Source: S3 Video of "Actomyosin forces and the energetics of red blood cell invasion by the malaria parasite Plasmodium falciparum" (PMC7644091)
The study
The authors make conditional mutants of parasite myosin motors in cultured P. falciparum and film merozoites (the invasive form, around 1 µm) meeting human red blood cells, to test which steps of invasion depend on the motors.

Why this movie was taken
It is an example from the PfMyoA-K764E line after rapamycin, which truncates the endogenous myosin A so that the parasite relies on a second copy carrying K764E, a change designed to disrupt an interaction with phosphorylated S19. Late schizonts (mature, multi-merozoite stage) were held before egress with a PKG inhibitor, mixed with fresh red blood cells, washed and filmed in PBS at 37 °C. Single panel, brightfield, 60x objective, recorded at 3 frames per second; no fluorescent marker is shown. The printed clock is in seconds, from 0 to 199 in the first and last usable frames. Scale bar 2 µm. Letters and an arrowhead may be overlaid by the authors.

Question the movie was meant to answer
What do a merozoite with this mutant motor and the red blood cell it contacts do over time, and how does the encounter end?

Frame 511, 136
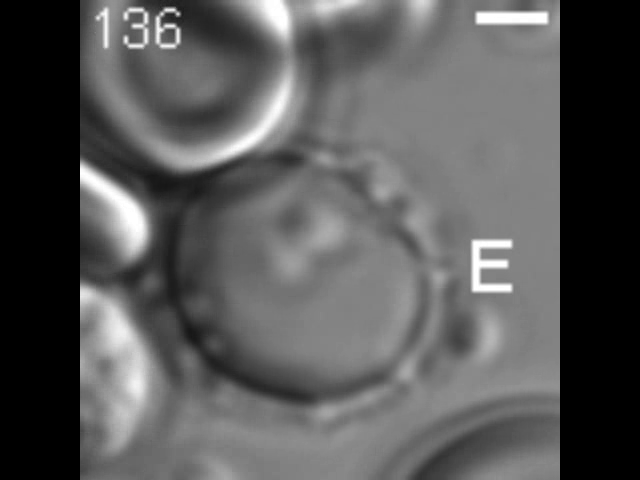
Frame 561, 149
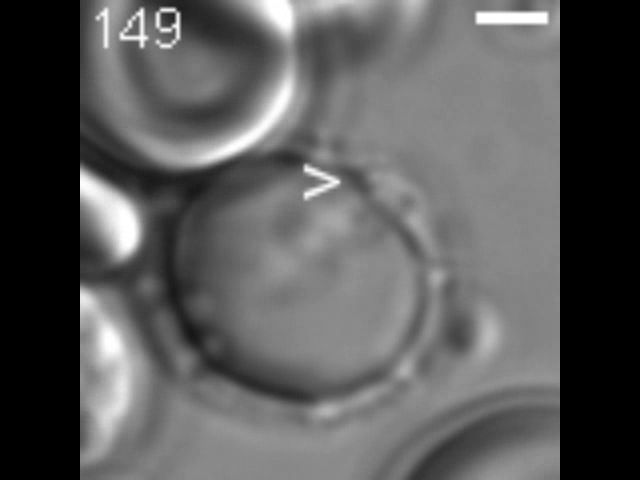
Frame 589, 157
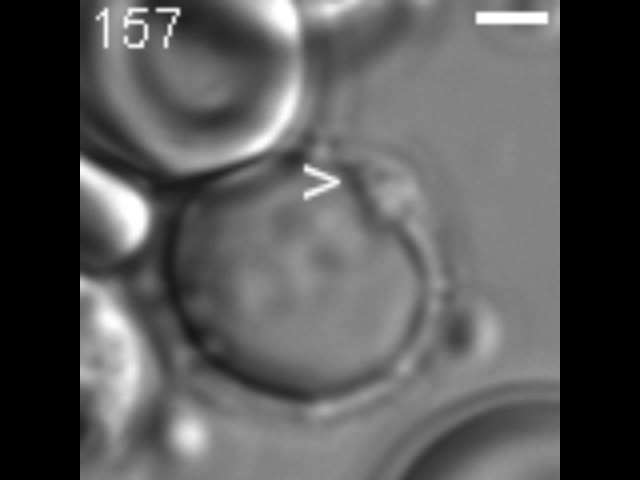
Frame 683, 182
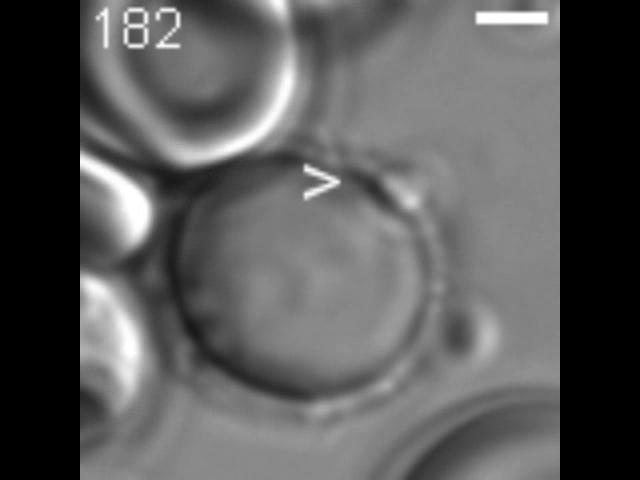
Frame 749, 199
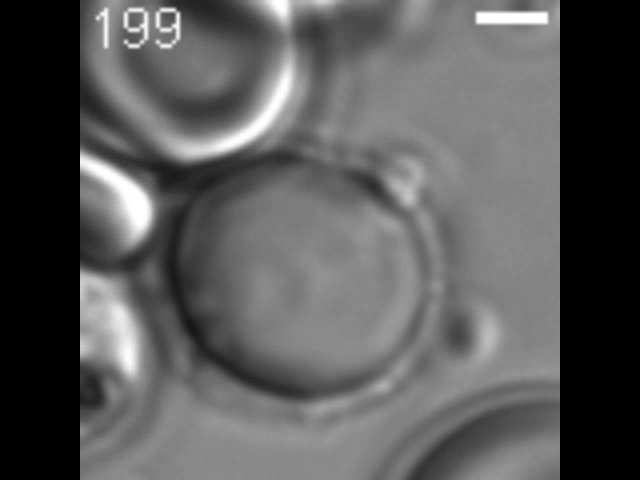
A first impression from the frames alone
A merozoite-sized body reappears at the entry site about 50 s after spiculation and stays attached. Seen: a flat pale swelling at the old entry site rounds up between clocks 151 and 161 over a local notch. It then sits outside the dark margin, alternating between round and wedge-like outlines to 199 without leaving. No free body is seen arriving there. Inference: an apparently internalised parasite was pushed back out but stayed tethered. This would mean the slower K764E motor allowed entry but not secure closure. Established knowledge: sealing-defective SUB2-null parasites are sometimes ejected from rounded hosts (cited in the notes), there with lysis. Here the host shows no obvious lysis. The arrowhead suggests the authors noticed this event, so the novelty lies in the delay, the tether and the intact host.

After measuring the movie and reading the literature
Parasite pushed back out, as authors reported
In one filmed cell, a malaria parasite with a weakened motor seems to get inside a red blood cell, then reappears outside at the same spot nearly two minutes later and stays attached, which is the event the authors made this movie to show.

What cannot be tested comes first. This is one unlabelled brightfield event, 1 of 1 K764E movie supplied. Whether the pore stayed open, whether the weakened motor caused the failure, and what drove the exit are not visible here.

The observation holds. A merozoite touches the red cell, dents it and enters from about 42 s. The host then shrinks and grows spicules. A patch outside the rim at the entry site measures 0.25-0.38 um2 until 150 s, then 0.70 um2 at 153 s and 1.04 um2 at 158 s, close to the merozoite outside at clock 7 (0.80 um2). Control angles at 60 and 90 degrees show no such rise at that time. The rim is notched inwards beneath the emerging body. No arriving body is seen in sampled frames, and the body stays to the end.

Several measurements weaken the reading. Bright structure already stood at the site at 106-118 s and had shrunk by 142 s. Interior texture began to fade well before the exit, so it does not mark it. The neighbour region has an unexplained frame step at 155.9 s, although the host region does not. The outline change at 174 s coincides with an image shift. A spicule or vesicle therefore keeps a small chance.

Ejection after incomplete invasion remains the best account, and it is the authors' own. The video title says K764E merozoites are 'more often ejected after internalisation'. Fig 6E prints this event and labels 161 s 'Ejection'. The text says such ejection follows echinocytosis, uses the same pore, and typically leaves the merozoite attached. S3 Fig B plots the delay, and this event falls within its spread. The authors report Type B rising from 5% to 16% in this line (n = 55 and 74), yet 4% of DMSO events also eject (13/333), so a single event cannot be assigned to the mutation.

The four other movies give 0 of 4 repeats, but none is a fair test. Two never internalise, and two end sooner after internalisation than the exit occurs here.

The nearest opened papers are the source itself and the SUB2-null study, where hosts lyse, sometimes with ejection. What is left is that this host shows no abrupt optical change for 38-48 s after the exit. That window is too short, and no dye was present, so I claim nothing from it. The reading is a correct account of what the movie was published to show, and adds little to it.

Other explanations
1) A spicule or host vesicle enlarging at the entry site while the parasite stays inside: about 0.07. For: bright bumps sit there from 90 s (163 px at 106-118 s), and interior texture fades before the exit. Against: abrupt growth to merozoite size at 151-158 s, the notch, and no such growth at 60 or 90 degrees. A parasite label is needed to settle it.
2) A second merozoite landing: about 0.02. Against: gradual rounding from within the rim, no arrival in sampled frames.
3) Refocus revealing a body already outside: about 0.01. For: shifts near 97-106 s and 174 s, and the neighbour-region step at 155.9 s. Against: no host-region step at 145-165 s.
4) Active premature egress rather than passive release: a variant of the mechanism, untested. The authors call the driving force unclear and say the merozoite appeared motile while emerging.

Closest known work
Nearest: PMC7644091 (source, opened): the same event, its delay and its attachment. Nothing of the finding is left as new except an untested remark about the host.
PMC7723409 (SUB2 null, opened by passages): hosts often stay rounded and lyse, often within about 14 min, sometimes with merozoite ejection; differs in mutant and in lysis, over a longer window than the 38-48 s seen here after exit.
PMC6152992 (Toxoplasma PKAc1, opened by passages): egress shortly after apparent invasion; differs in organism, and needs PLP-1.
PMC4344246 (opened by passages): RON2-peptide-treated merozoites embed without forming rings; the passages read do not mention ejection.
Reference 48 of the source (AMA1 mutants, 'Type III' invasion) is known here only through the source's account; searches did not return it.

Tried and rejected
An automatic circle fit to the host rim diverged; fixed-centre radial kymographs replaced it, and margin radii at -10 and 20 degrees are unreliable. A first jump analysis sliced frames instead of pixels, so its printed numbers are void; redone in a check. Interior fading as a marker of exit was rejected because it began before the exit. My first report gave 28-33 s as the S4/S5 follow-up after the E label; this was wrong: about 23-28 s for S4 and 54-60 s for S5. 'Novelty lies in the delay, the tether and the intact host' is rejected for delay and tether, which are in print; the intact host rests on too short a window.

